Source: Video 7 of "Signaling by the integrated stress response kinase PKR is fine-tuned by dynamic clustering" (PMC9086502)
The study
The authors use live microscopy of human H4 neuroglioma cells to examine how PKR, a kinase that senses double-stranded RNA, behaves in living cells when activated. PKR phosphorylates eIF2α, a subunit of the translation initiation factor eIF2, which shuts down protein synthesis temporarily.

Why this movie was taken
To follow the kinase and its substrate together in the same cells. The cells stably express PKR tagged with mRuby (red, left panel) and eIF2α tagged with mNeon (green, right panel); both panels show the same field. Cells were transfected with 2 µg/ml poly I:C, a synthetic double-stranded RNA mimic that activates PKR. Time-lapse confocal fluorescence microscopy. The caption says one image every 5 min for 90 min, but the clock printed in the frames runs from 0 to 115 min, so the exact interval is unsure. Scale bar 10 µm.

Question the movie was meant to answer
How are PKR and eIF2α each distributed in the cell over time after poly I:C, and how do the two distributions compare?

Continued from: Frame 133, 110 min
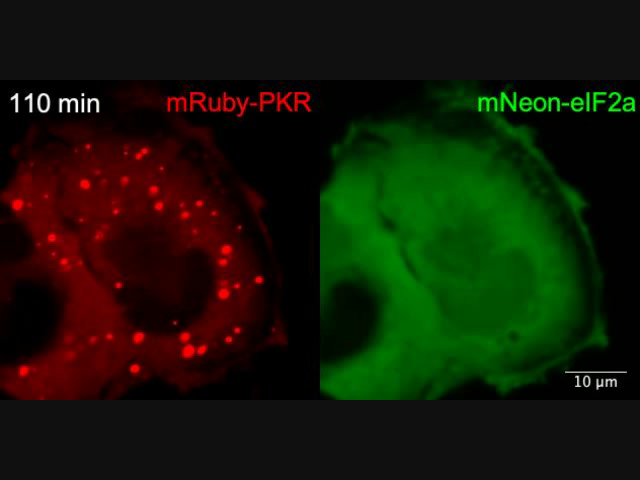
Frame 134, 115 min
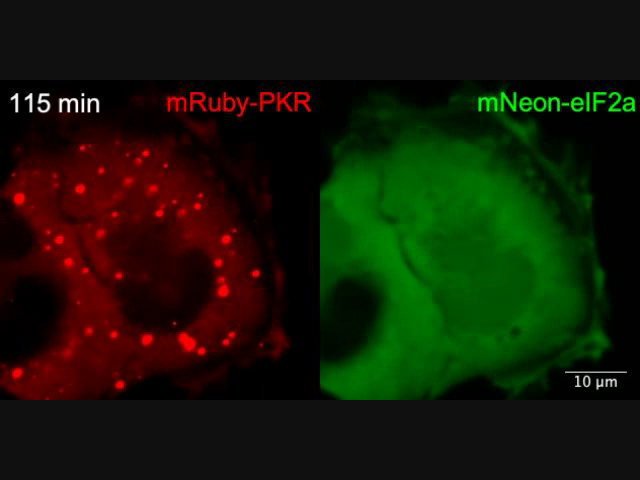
The neighbour is extending the PKR response it began at 105 minutes. Its foci by the shared border have persisted and several are brighter, while its lower cytoplasm shows fewer but more distinct foci. Small assemblies there may be growing by recruitment or merging, though some could have left the section. Its dispersed mRuby-PKR has fallen by roughly another 5 to 10% relative to mNeon-eIF2α, so clusters probably still draw on the soluble pool, if more slowly than in the previous interval.

In the central cell, the largest body beneath the nucleus and a smaller one just above it have joined into one two-lobed mass. That could be fusion caught before rounding, but earlier pairs touched and separated, as the pair near the upper margin has now done.

mNeon-eIF2α remains diffuse in both cells, and its dark spot still sits beside the joined mass rather than on it. Over this movie, PKR condenses abruptly and cell by cell while its substrate never visibly concentrates with it. Phosphorylation therefore needs either transient eIF2α visits to clusters or active dispersed kinase, and these tags cannot separate the two.

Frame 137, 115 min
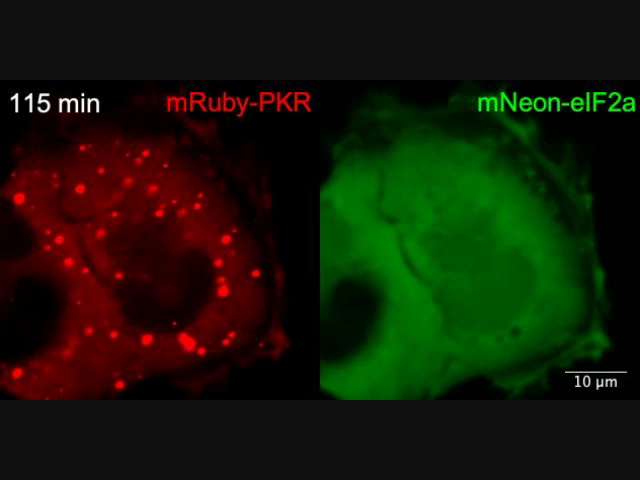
The PKR assemblies and their substrate have not advanced: the clock still reads 115 min, and every mRuby-PKR focus in both cells keeps its place, shape and brightness. Because this is the same time point shown again, the unchanged two-lobed mass beneath the central nucleus cannot tell us whether two PKR bodies are fusing or only touching. It also cannot show whether the neighbour's clusters are still drawing in soluble kinase.

mNeon-eIF2α likewise remains diffuse in both cells, with no enrichment at even the largest PKR body. Whether eIF2α passes through clusters or meets dispersed kinase stays open. The clusters persist to the end, but the movie does not show whether they still depend on poly I:C or on continuing kinase activity.

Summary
PKR senses double-stranded RNA. From other work, several kinases bind one long RNA, dimerize, autophosphorylate and then phosphorylate eIF2α, stalling most translation initiation. In these H4 cells both proteins began dispersed in the cytoplasm, with PKR largely kept out of the central nucleus. For 40 minutes PKR formed no lasting assembly; faint specks at 15 and 30 minutes disappeared. At 45 minutes the central cell abruptly gathered PKR into about two dozen puncta around its nucleus, while the dispersed PKR there dropped more than eIF2α, which points to recruitment from the soluble pool. About 45 bright puncta were present by 60 minutes, and dispersed PKR then fell in the upper cytoplasm where the later foci appeared. Number and size changed little to 70 minutes, and later clusters moved, touched and perhaps sometimes merged. The neighbour stayed diffuse until 105 minutes, when a few foci appeared, with many by 110 and a falling dispersed pool to 115. Separate thresholds, probably set by poly I:C reaching each cytosol, would explain the delay. eIF2α stayed diffuse throughout, and cell edges kept remodelling with no visible link to PKR.

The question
The movie answers the distribution question clearly for these two cells. Both proteins are diffuse from 0 to 40 minutes, although eIF2α enters the central nucleus (about 80% of its cytoplasmic level) far more than PKR does (about a sixth). From 45 minutes in the central cell, and 105 in its neighbour, PKR occupies bright cytoplasmic clusters plus a dimmer dispersed pool, while eIF2α stays diffuse. From 45 to 115 minutes eIF2α at the bright PKR puncta matches its surroundings to within about 2%. In the study's Video 8 the same comparison finds mNeon-K3L, a viral protein from the same kind of experiment, clearly enriched in PKR clusters, so recruitment that strong would have shown. This is lack of enrichment, not proof of exclusion. The movie does not show whether clustered or dispersed PKR is active, or where eIF2α is phosphorylated. Clusters alone do not report activity: in the study's Video 6, PKR lacking Thr446, an activating autophosphorylation site (PMC8080564), still forms them.

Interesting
First, the neighbour holds two unlike dark bodies. One, in view from about 70 minutes, keeps three quarters of the cytoplasmic eIF2α and little PKR, like the central nucleus, so it is probably the nucleus. The larger round one holds almost none of either protein. The difference is clear; its cause is not. It is probably a vacuole, but a second nucleus with altered eIF2α import is possible. Test with a DNA stain, a fluid-phase dextran and a lysosome dye.

Second, adjacent cells assemble PKR about an hour apart, each abruptly. The timing is clear and fits the study's Video 1, where cells also start at different times, but two cells cannot establish a threshold. RNA delivery, PKR level or a signal between cells could set it. In A549 cells PKR joins labelled poly I:C as the RNA enters (PMC9388085). Test with labelled poly I:C, an endosome-rupture reporter and microinjected RNA doses.

Third, touching clusters have mixed fates: some pairs separate, others become one round body, and the largest body joins a smaller one into a two-lobed mass at 115 minutes. Separation is fairly certain, fusion less so. The study's Video 1 shows both merging and segregation, and in A549 cells most PKR in such foci exchanges little while foci both fuse and split (PMC9388085), so RNA bridging might limit merging. Test with fast volumetric imaging, photobleaching recovery in these cells and PKR dimerization mutants.

